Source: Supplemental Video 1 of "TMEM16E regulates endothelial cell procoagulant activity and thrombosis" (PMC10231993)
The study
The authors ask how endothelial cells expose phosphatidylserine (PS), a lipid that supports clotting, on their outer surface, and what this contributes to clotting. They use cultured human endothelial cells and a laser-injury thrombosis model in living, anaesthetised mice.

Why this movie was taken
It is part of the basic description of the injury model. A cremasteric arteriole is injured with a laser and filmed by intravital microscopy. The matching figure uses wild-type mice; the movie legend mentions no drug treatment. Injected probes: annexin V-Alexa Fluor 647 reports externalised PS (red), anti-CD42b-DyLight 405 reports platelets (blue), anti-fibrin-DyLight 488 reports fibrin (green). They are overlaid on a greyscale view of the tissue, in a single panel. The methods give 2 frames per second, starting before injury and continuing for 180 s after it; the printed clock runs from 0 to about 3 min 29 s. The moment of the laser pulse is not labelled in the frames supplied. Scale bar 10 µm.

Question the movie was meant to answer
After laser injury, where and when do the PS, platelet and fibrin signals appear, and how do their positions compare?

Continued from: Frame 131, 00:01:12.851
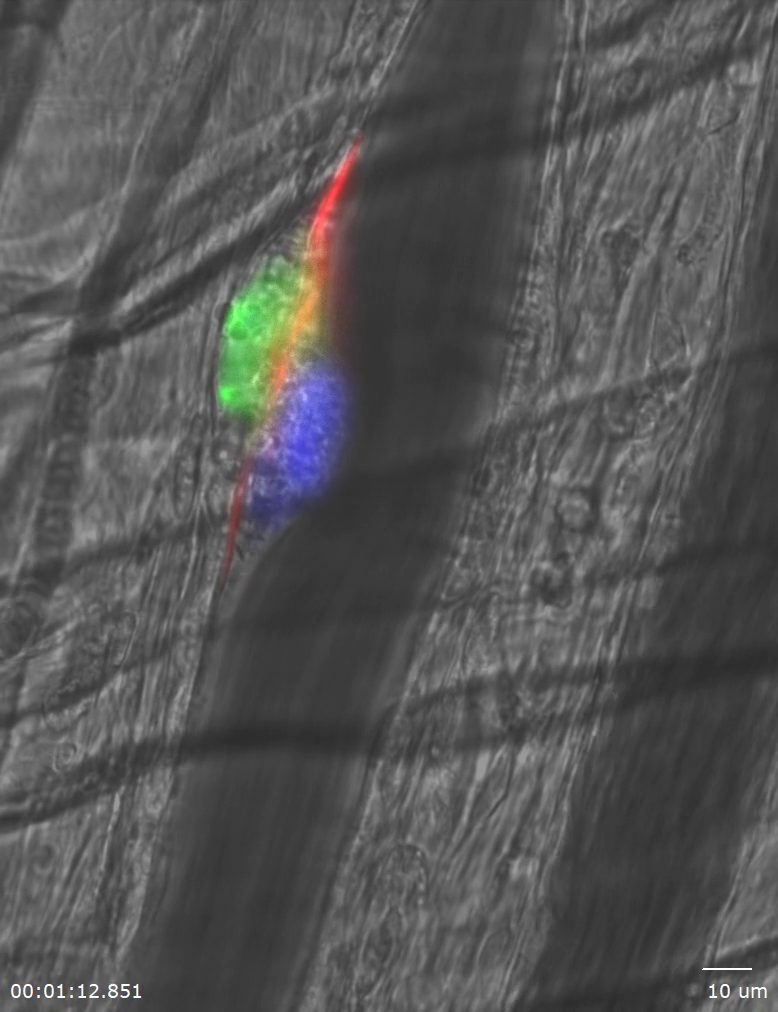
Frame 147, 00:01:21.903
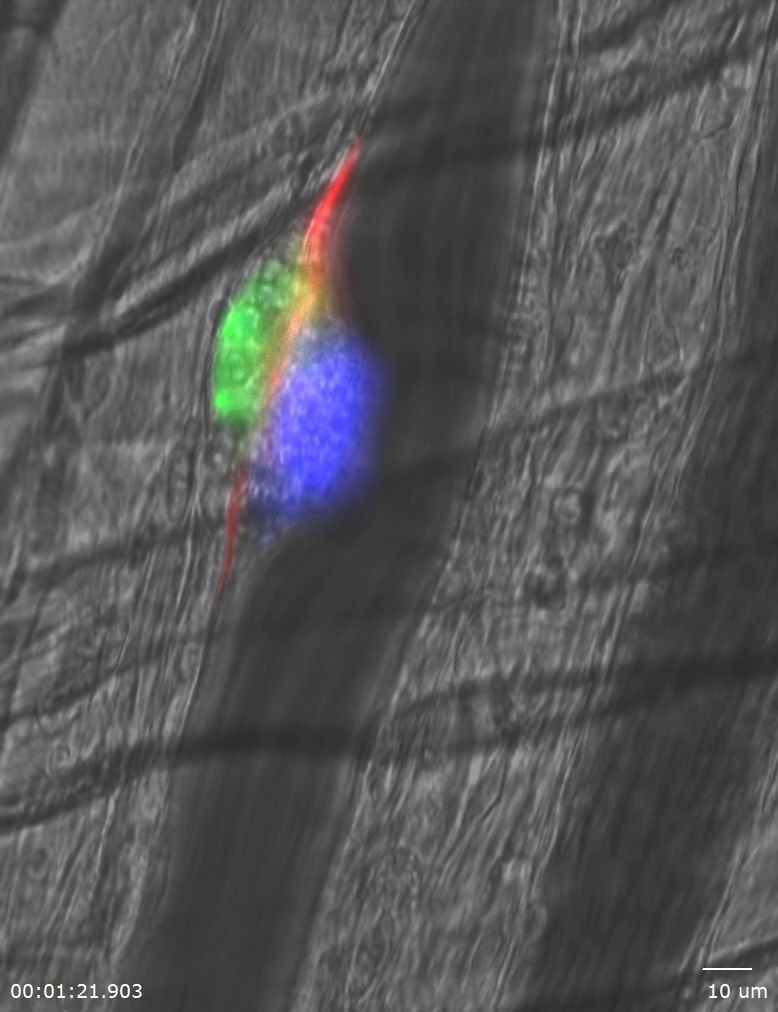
The wound is adding platelets faster than flow removes them, and this plug is staying in place. Over 9 s the CD42b signal brightens and the dome's outline nearly doubles in area, reaching about 8 µm further into the lumen and roughly 9 µm upstream over the fibrin edge, while its downstream edge hardly moves. The earlier mass slid downstream before embolising, so the bonds to the wall are probably holding better here, which weakens my suggestion of poor anchorage for now. Platelets are probably being captured mainly on the flow-facing and luminal surfaces, where higher shear favours von Willebrand factor–CD42b tethering, with ADP and thromboxane activating newcomers. The open channel beside the plug narrows to roughly 22 µm, which should increase drag on it.

PS at the wall is also still increasing, though not inside the plug. The thin annexin V streak downstream brightens by about 60% and lengthens by 2–3 µm, while fibrin in the pocket gains only about 15%. Slow probe binding could contribute, but the streak keeps its line along the wall behind the platelets, so this gain again points to wall cells rather than the bulk of the growing plug.

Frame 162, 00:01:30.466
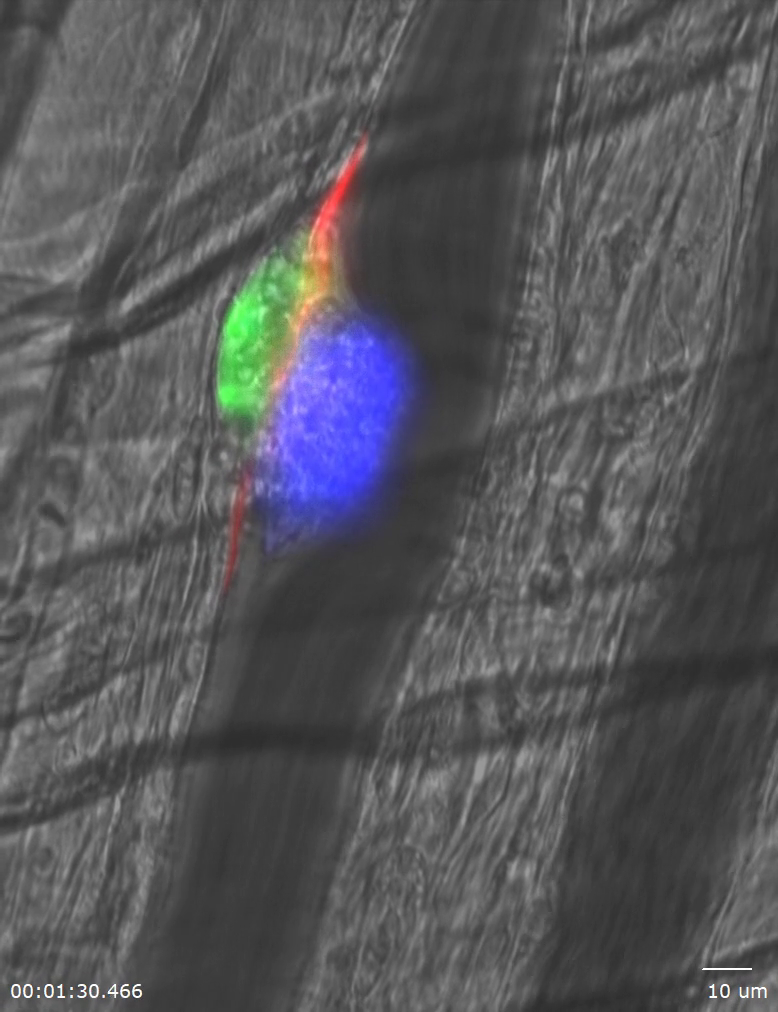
The plug keeps growing in place, because platelet capture at the wound still outpaces loss to flow. Over 8.6 s the CD42b-marked outline grows by about half, advancing steadily about 5 µm further into the lumen and a similar distance upstream, with little downstream shift and no visible embolus. More than a third of the plug now reaches the top of the display range, so its even appearance cannot tell whether platelets are packing more closely or adding depth. The attachment has now held while the open channel narrowed to about 17 µm, further supporting firmer anchorage than in the mass that slid away, although drag should keep rising.

Pale space just downstream, between the wall and the deflected blood column, suggests a sheltered, red-cell-poor wake where agonists could linger.

The downstream annexin V streak brightens by about another 20%, so PS exposure or probe binding at the wall is slowing but not finished. Fibrin stays in the pocket, with only a faint mixed fringe at the plug's upstream base. Pale, granular material there carries little CD42b and could be platelets that shed it, or wall debris. Most of the growing plug still shows no detectable PS.

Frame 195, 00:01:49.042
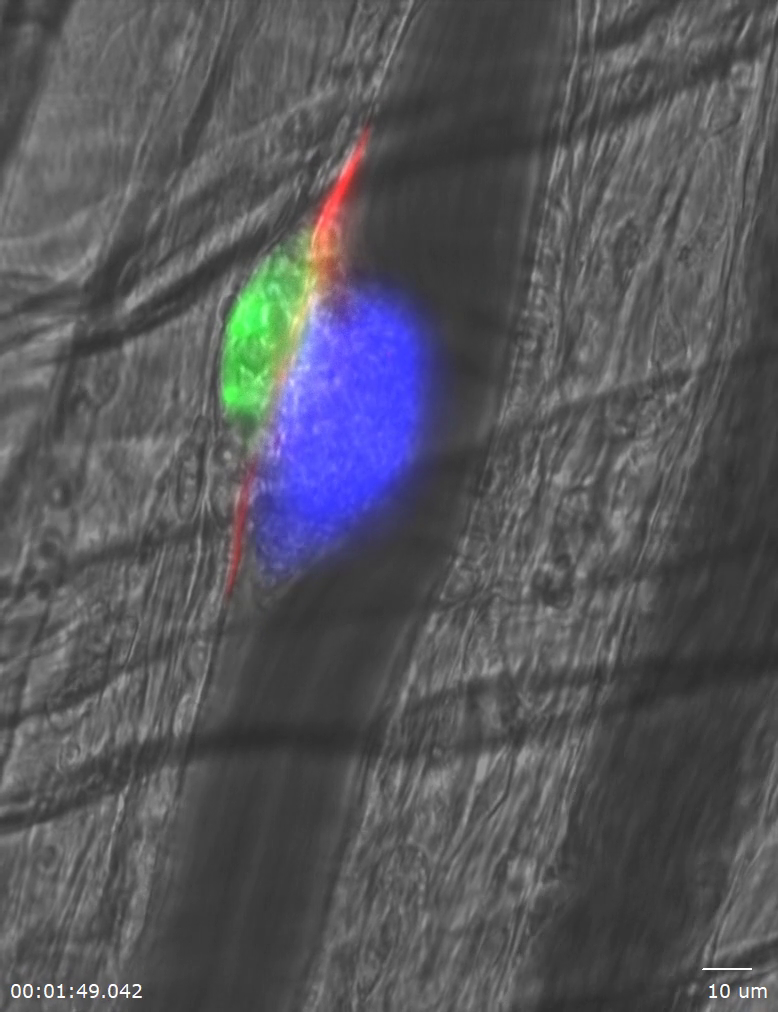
The plug is still gaining platelets but is nearing a balance between capture and loss. Over 18.6 s the CD42b-marked dome advances only about 4 µm further into the lumen, much slower than before, leaving a channel of roughly 15 µm, where rising shear probably strips newcomers. It gains about 5 µm at each end, so it is growing in place rather than sliding. Downstream, looser, dimmer platelets fill the pale space, supporting a sheltered wake that retains them. At 105.7 s a thin platelet tail reaches about 13 µm beyond this edge, but it is gone within about 2 s, probably shed as small emboli while the denser body stays anchored.

The fibrin pocket keeps its position with little further gain, while the downstream annexin V streak brightens by about another 30% and edges slightly along the wall. PS exposure at the wall is thus still rising or being revealed by slow probe binding. A faint annexin V fringe now overlaps CD42b at the plug's upstream base, so a few platelets there may expose PS, although wall signal seen through the plug could look the same. The bulk remains annexin V-negative.

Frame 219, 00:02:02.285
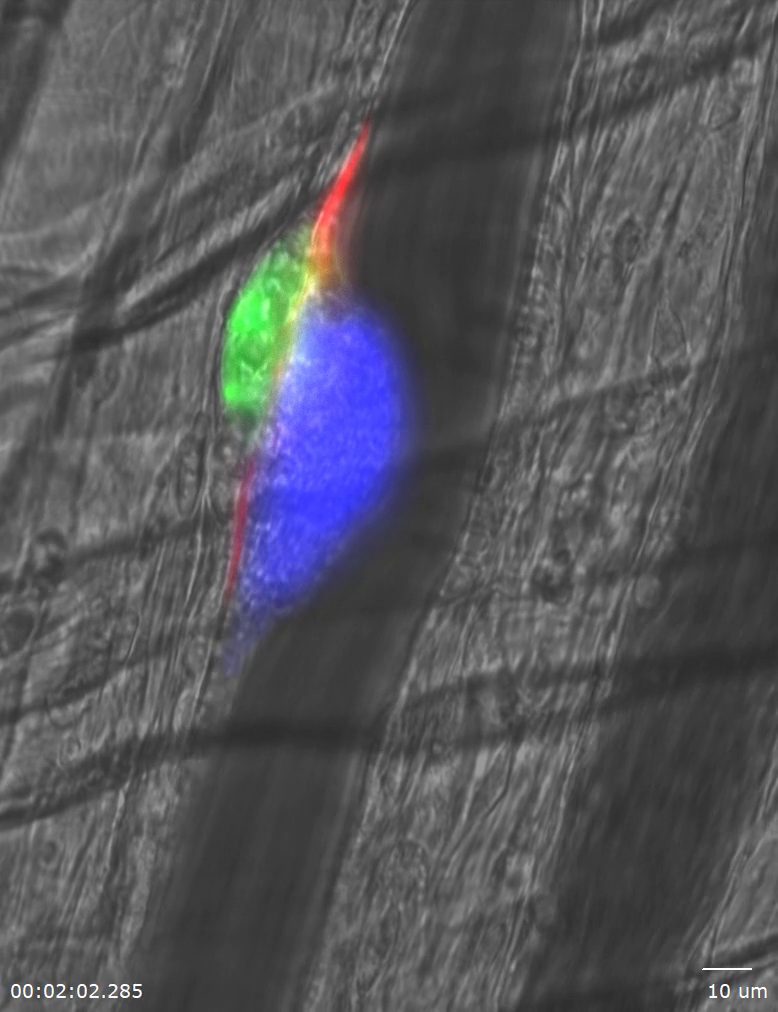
The plug has stopped growing into the lumen and is being reshaped by flow, so the near-balance has tipped toward displacement. Over 13 s the CD42b-marked dome draws back about 4 µm from the lumen, reopening the channel to roughly 18 µm, and its upstream edge retreats about 3 µm. Meanwhile platelets fill the sheltered wake, then form a dim tail that reaches about 18 µm further downstream and persists. Drag is probably shifting loosely bound outer platelets along the wall. Platelet contraction could also pull the dome inward, but would not alone explain the tail. The body creeps far more slowly than the mass that embolised, so most wall bonds still seem to hold.

The fibrin pocket and both annexin V segments stay put, and the tail passes the downstream PS streak without carrying annexin V with it. The upstream annexin V fringe remains as CD42b-rich platelets withdraw, favouring wall cells or a few firmly anchored platelets as its source.

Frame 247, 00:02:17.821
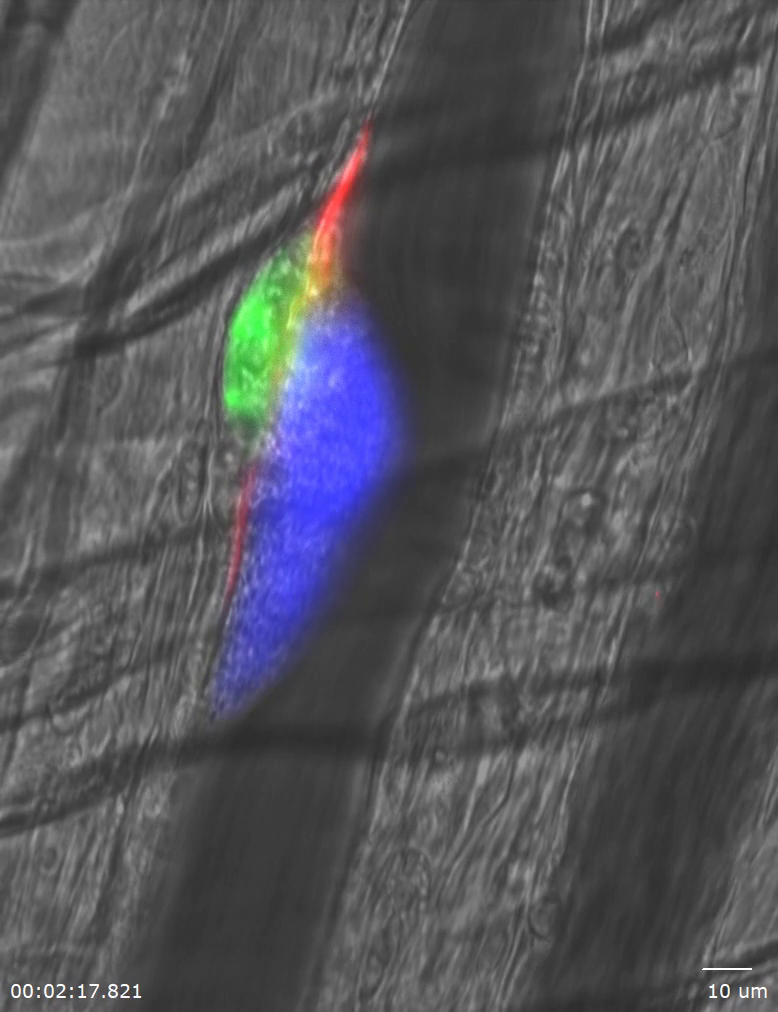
The plug is being remodelled into a streamlined teardrop while its upstream base stays anchored. Over 15.5 s the CD42b-marked tail first fills in, then its tip advances roughly 10 µm, mostly in the last 8 s. The shoulder just downstream of the dome's peak draws in, while the peak and upstream edge barely move. Outer platelets are therefore probably being dragged or rolled into the sheltered wake, where fresh capture may add to them. Because the base holds, this is unlike the whole-body slide that preceded the embolisation near 57 s. Individual grains are visible in the tail, suggesting looser packing than in the dome, so it may be the part most likely to shed, although no embolus leaves here.

Both annexin V segments and the fibrin pocket keep their places. The tail now reaches more than 20 µm beyond the downstream PS streak, without detectable annexin V or fibrin. Platelet redistribution thus still brings no matching PS exposure, although poor probe penetration is a less convincing explanation in this loose tail than in the dense dome.

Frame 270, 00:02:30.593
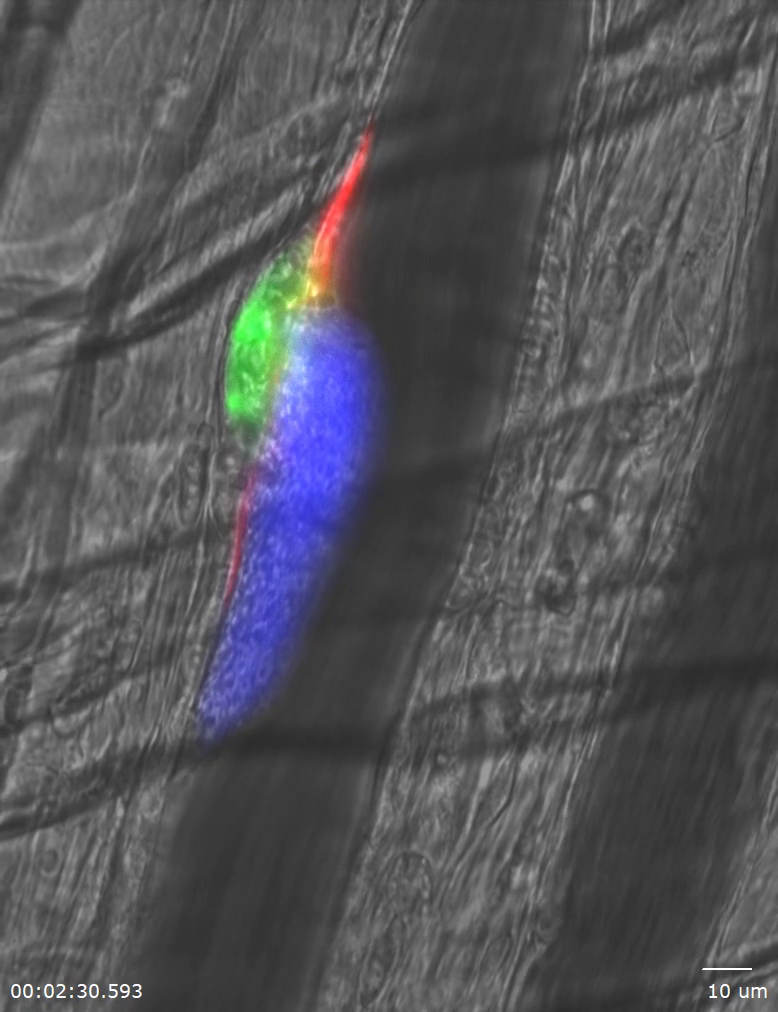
The plug is losing height and some of its platelets, and is becoming a longer, more even body. The CD42b-marked dome drops about 4 µm back from the lumen, mostly in the first 2 s and abruptly within a single half-second step, then subsides slowly. Total CD42b signal falls by about 10% in those 2 s and does not recover, too sudden for bleaching, so the outermost platelets at the peak, where shear is highest, were probably shed as well as rolled downstream. No separate embolus is visible. The tail responds afterwards: its tip advances about 6 µm, mainly over the next 4 s, and its far end thickens. My view that the tail was likeliest to shed therefore looks doubtful. The channel reopens to roughly 22 µm, which should reduce drag and may explain the slowing.

The upstream platelet edge also withdraws 3–4 µm, so the base is less fixed than I said. It leaves behind a pale, granular, CD42b-poor fringe with annexin V and fibrin signal, favouring wall cells or firmly bound platelets as that PS source. The PS lines and fibrin otherwise stay put.

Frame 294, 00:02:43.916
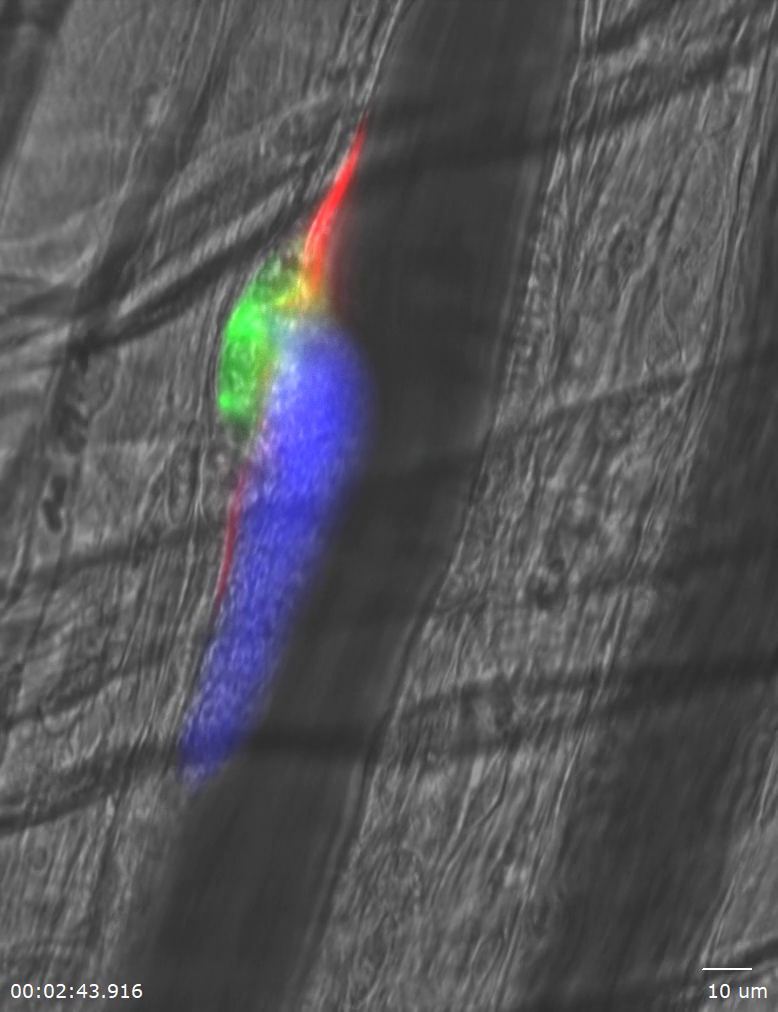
The plug is being drawn out into a longer, thinner body as flow shears its flank while the wound still holds its base. Over 13 s the CD42b-marked tail creeps about 9 µm further downstream at a nearly steady pace, and the lumen-facing flank behind the dome thins by roughly 2 µm. The peak drops only about 1 µm and the upstream edge retreats about 3 µm, so platelets are probably being passed along the plug by breaking and re-forming contacts. Total CD42b signal falls by about 10%, which could reflect unseen shedding, loss of CD42b or bleaching. There is no acceleration like that before the embolisation near 57 s, so complete wall failure does not look imminent.

Both annexin V lines and the fibrin pocket stay in place, and the mixed annexin V–fibrin fringe is again left uncovered upstream.

In a nearby capillary, blood changes within about 2 s from a smooth streak to single-file, resolvable red cells, then shows gaps, while the arteriole still streams. The same capillary carried resolvable cells for much of the period between about 22 and 131 s, so this is a return to slow flow rather than a new event. Ordinary capillary intermittency is the simplest explanation.

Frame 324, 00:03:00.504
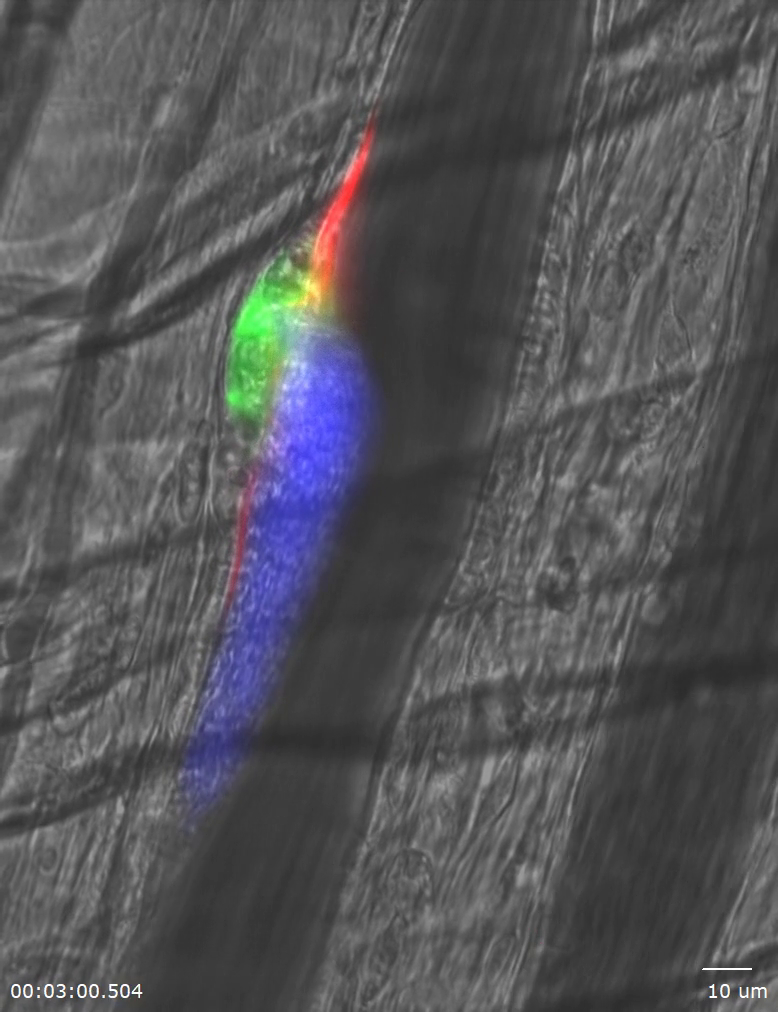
The plug is still being stretched into its lee, but more slowly, so platelet contacts are yielding gradually while its hold on the wound persists. Over 16.6 s the CD42b-marked tail creeps about 9 µm further downstream, at roughly 0.5 µm per second, without the acceleration that preceded the embolisation near 57 s. The plug behind the dome narrows by 1–2 µm and the tail's far end becomes thinner, dimmer and grainier, while the peak barely moves. Total CD42b signal falls by about 12% with little loss of area, so platelets are probably being redistributed more than added, with some thinning, small-scale shedding or bleaching as well.

Both annexin V segments, the upstream annexin V–fibrin fringe and the fibrin pocket hold their places. The lengthening tail still shows neither signal, so PS and fibrin remain tied to the injured wall.

In the nearby capillary, the resolvable red cells give way to a smooth streak again within about 5–8 s, so faster flow has resumed. Its repeated changes of pace favour ordinary intermittency over lasting obstruction.

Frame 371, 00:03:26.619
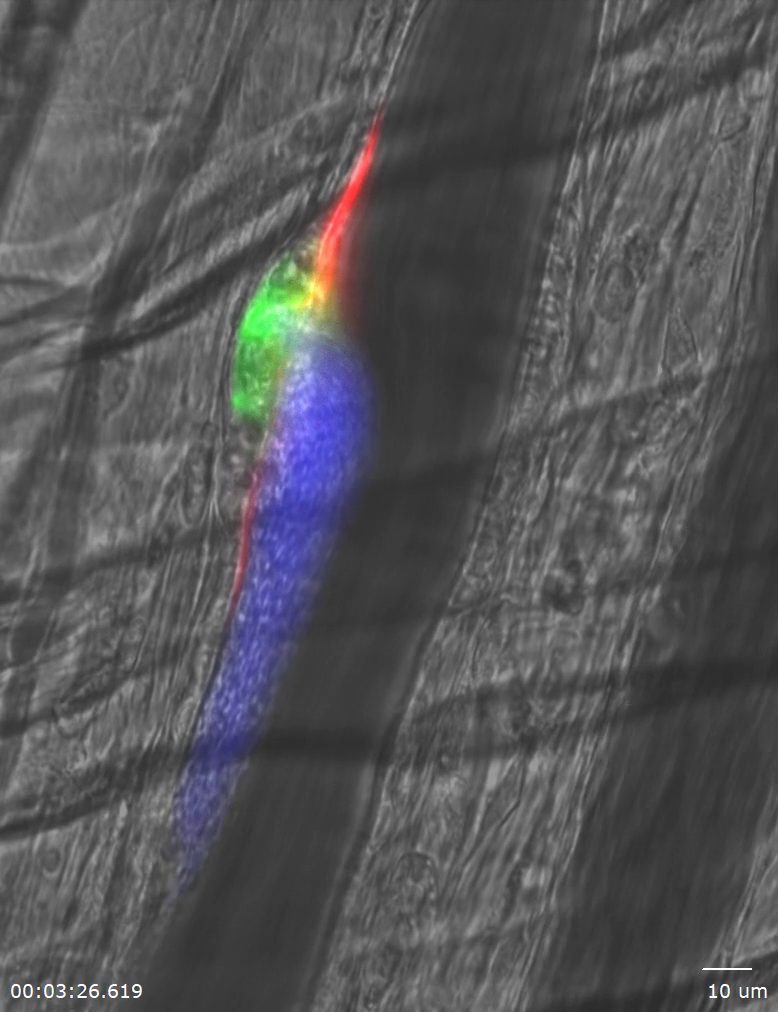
The plug is still creeping along the arteriole wall, so its platelet contacts keep yielding slowly under shear while its base holds. Over 26 s the CD42b-marked tail advances about 11–13 µm at a nearly steady 0.4–0.5 µm per second. The dome loses only 1–2 µm in height and at its upstream edge, while the tail becomes slimmer, dimmer and grainier. CD42b signal falls by about another 16% although the outline shrinks only about 4%, fitting redistribution and gradual loss rather than growth; bleaching or shedding of CD42b could contribute. No large embolus leaves, perhaps because the streamlined shape and partly reopened channel limit drag; clot contraction could also help, but cannot be measured here.

Both annexin V segments and the mixed fringe persist, and the upstream tip edges 1–2 µm further against the flow. Fibrin stays in its pocket but dims by roughly 10–15%, from bleaching, slow focus drift or fibrin loss. Near the movie's end, PS and fibrin have therefore persisted at the wound through the loss of successive platelet masses and beneath a long-lived plug, whose bulk remains annexin V-negative. This favours injured endothelium as the main PS source, although without an endothelial marker, wall-bound platelet membrane cannot be excluded.

